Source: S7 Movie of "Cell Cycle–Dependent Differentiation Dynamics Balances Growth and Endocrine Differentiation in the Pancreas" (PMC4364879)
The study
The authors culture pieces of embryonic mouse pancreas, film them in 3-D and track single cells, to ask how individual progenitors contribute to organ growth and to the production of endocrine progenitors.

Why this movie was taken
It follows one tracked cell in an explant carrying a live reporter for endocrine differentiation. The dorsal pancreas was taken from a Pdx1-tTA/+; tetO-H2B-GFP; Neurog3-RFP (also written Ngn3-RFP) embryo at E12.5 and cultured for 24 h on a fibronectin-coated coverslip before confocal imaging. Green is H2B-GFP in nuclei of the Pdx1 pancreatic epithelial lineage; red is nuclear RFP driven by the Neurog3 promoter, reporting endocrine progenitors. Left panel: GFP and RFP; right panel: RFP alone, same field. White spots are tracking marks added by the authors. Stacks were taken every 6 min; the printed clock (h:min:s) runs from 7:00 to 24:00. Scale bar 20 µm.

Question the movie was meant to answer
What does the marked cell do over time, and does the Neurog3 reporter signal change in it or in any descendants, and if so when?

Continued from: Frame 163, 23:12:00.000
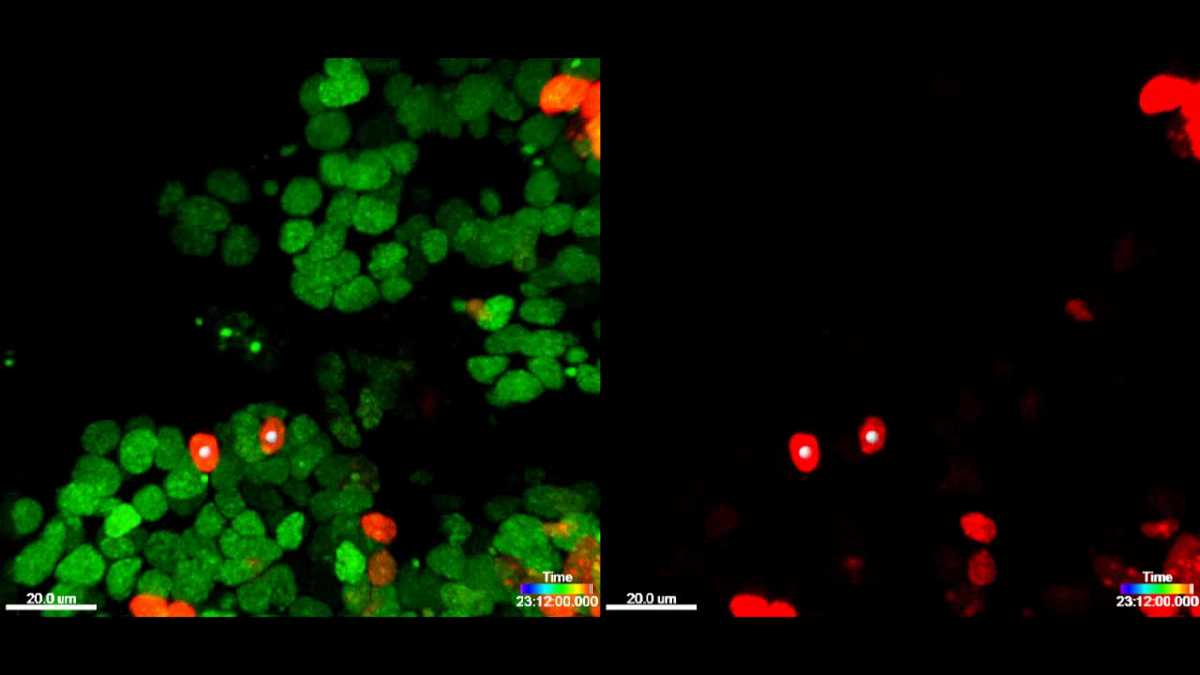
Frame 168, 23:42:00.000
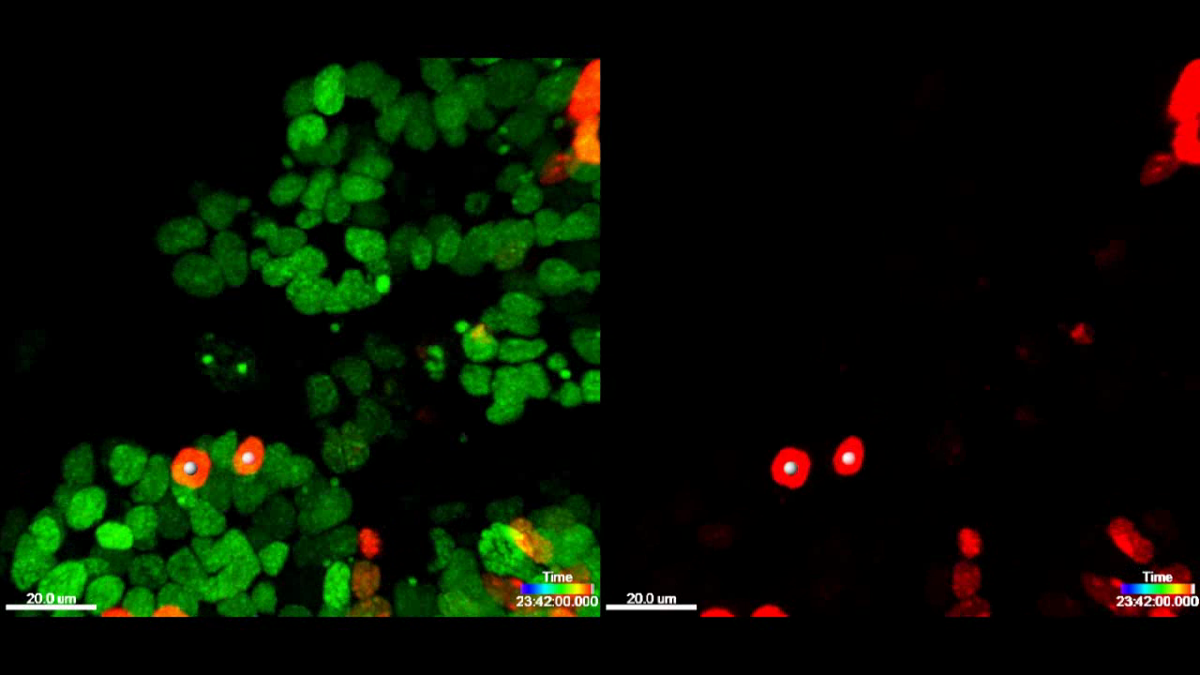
Both daughters are now strongly Neurog3-RFP-positive, nearly 15 h after birth, with the later one close to its sister in displayed brightness. Its signal continues to even out and strengthen, which supports delayed reporter accumulation, although saturation in the first daughter would hide any remaining difference. The sisters converge from about 15 to 13 µm by 23:24, then hold. Both drift the same way, the later one farther (about 7 µm against 5 µm), so tissue flow probably combines with their own movement. The first daughter's nucleus elongates and looks slightly waisted at 23:30, but is broad and rounded by 23:42. It has not divided, so deformation or turning among neighbours is likely.

Below, the upper nucleus of the stacked committed pair shrinks and becomes irregular, from partial exit or condensation. In the other lobe, a progenitor shows coarse, rosette-like chromatin at 23:24, suggesting mitosis, without clear separation. Fragmented GFP bodies emerging between lobes from 23:30 suggest continuing cell death.

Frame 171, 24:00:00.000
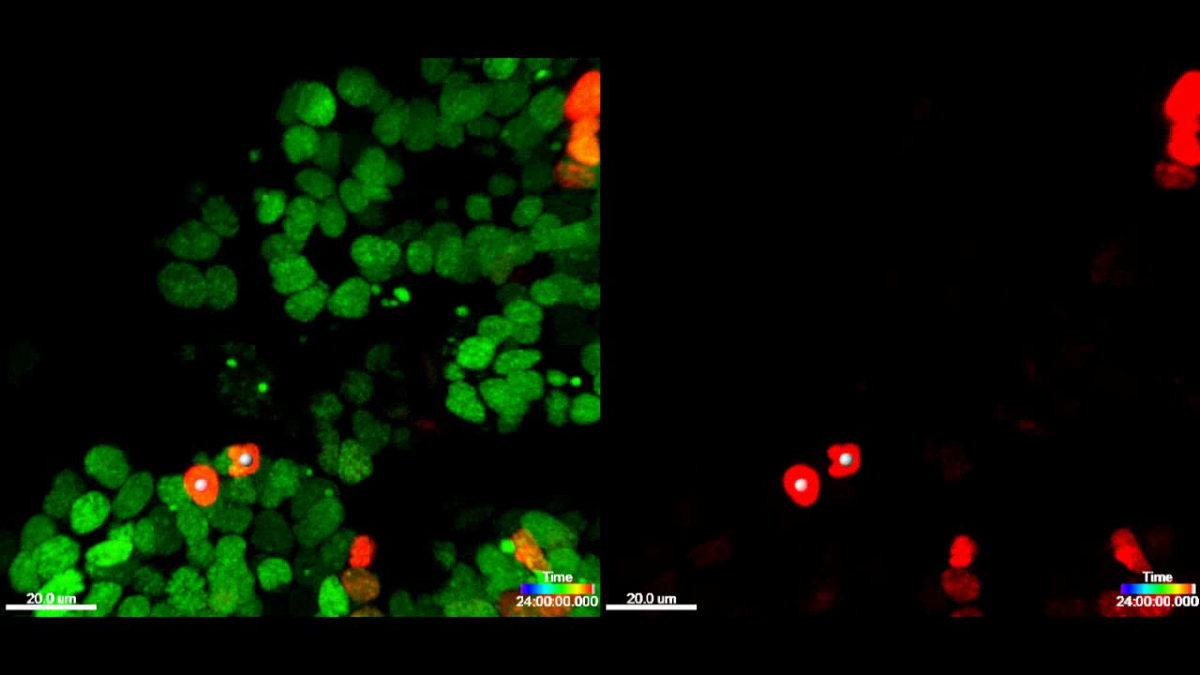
The tracked progenitor ends the film with two endocrine-committed daughters, both strongly Neurog3-RFP-positive 15 h after the 8:48–8:54 division. Neither shows a further rise, though display saturation would hide one. The sisters close from about 13 to 12 µm, mostly because one moves about 4 µm while the other barely shifts. The less mobile sister's nucleus narrows, then becomes notched and lobed by 24:00. Its GFP-positive neighbour may be indenting it; a single frame without condensed chromatin is not evidence of division. Both lie at the margin of their lobe, beside a largely GFP-free gap, but still in line with GFP-positive neighbours. In other work endocrine progenitors delaminate from the epithelium (PMC11269303); no such exit is evident here yet.

Overall, reporter signal appeared about 10 h after birth in one daughter and about 12 h in the other. This pair therefore reached a symmetric fate slightly out of step. Priming of the mother before division could explain that, but so could later signals shared by both, and one lineage cannot decide.

Nearby, a bright GFP body becomes several globules, consistent with apoptotic debris. The small RFP body in the other lobe is lost by 24:00, leaving its identity unresolved.

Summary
Multipotent Pdx1-lineage progenitors renew the epithelium by dividing, while some switch on Neurog3 and become endocrine progenitors. From other work, Notch signalling limits that switch, and RFP lags and outlasts Neurog3 itself. At 7:00 the tracked cell has dim H2B-GFP and no visible RFP. It rounds up, condenses its chromatin and divides between 8:48 and 8:54. For about ten hours its daughters remain RFP-negative while they repeatedly separate and reconverge, about 10 to 32 µm apart, as tissue flow combines with their own movement.

Neurog3-RFP then appears in one daughter, as a trace from about 18:54, a dim nucleus at 19:24 and bright by 20:12. The other follows about two hours later: barely positive at 20:54, distinct by 21:42 and strong by 23:42. Neither daughter divides again.

Around them, RFP-negative progenitors keep dividing (14:48, 16:54, 17:06), and one cell that is already RFP-positive divides at 19:18–19:36 into two RFP-positive daughters. Compact GFP globules suggest cell death, and committed nuclei deform and change neighbours. Many abrupt RFP appearances and losses elsewhere fit movement in depth better than promoter switching.

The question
The marked cell divides once, at 8:48–8:54, without detectable Neurog3-RFP. Both daughters later become positive: the first about 10 h after birth, the second at about 12 h. The movie answers this clearly for the outcome and partly for timing. Frames at 7:00 (RFP-negative mother), 8:48 and 8:54 (condensed chromatin, then two compact masses about 11 µm apart), 12:12 (two RFP-negative daughters), 20:54 (one bright, one barely positive) and 24:00 (both strong) show it. Reporter lag hides true promoter onset, so the film cannot decide whether commitment preceded division. One lineage cannot establish how common this symmetric outcome is; in the same study's S6 movie, one daughter becomes RFP-positive while its sister divides again.

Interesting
1. The sisters reach the same fate after wandering up to 32 µm apart. This could mean a primed state inherited from the mother, although they are close together again, 9–13 µm apart, by the time the second turns on. The separation is clear; the cause is uncertain. Compare many sister pairs with unrelated neighbours matched for position, alongside a live Notch reporter.

2. A Neurog3-RFP-positive cell divides in this same field: RFP spills out around condensed chromatin at 19:18, two masses part at 19:30, and both daughter nuclei are strongly positive by 19:48. The division is clear. Endocrine pairs can therefore arise by two routes, division before reporter onset, as in the tracked cell, or after it. The authors' caption to the S8 movie calls the second route rare. Whether Neurog3 protein was high at that mitosis is unknown. Measure the interval from RFP onset to mitosis in many cells, and stain for NEUROG3 and phospho-histone H3.

3. Fragmenting GFP nuclei suggest death during growth; at 17:06 a ring-shaped one touches an RFP-positive nucleus and fragments by 17:18. Death could remove progenitors and distort lineage counts, or reflect culture or light stress. Death is likely, its relevance in vivo unknown. Use a live caspase reporter, unimaged explants and fresh E13.5 pancreas.

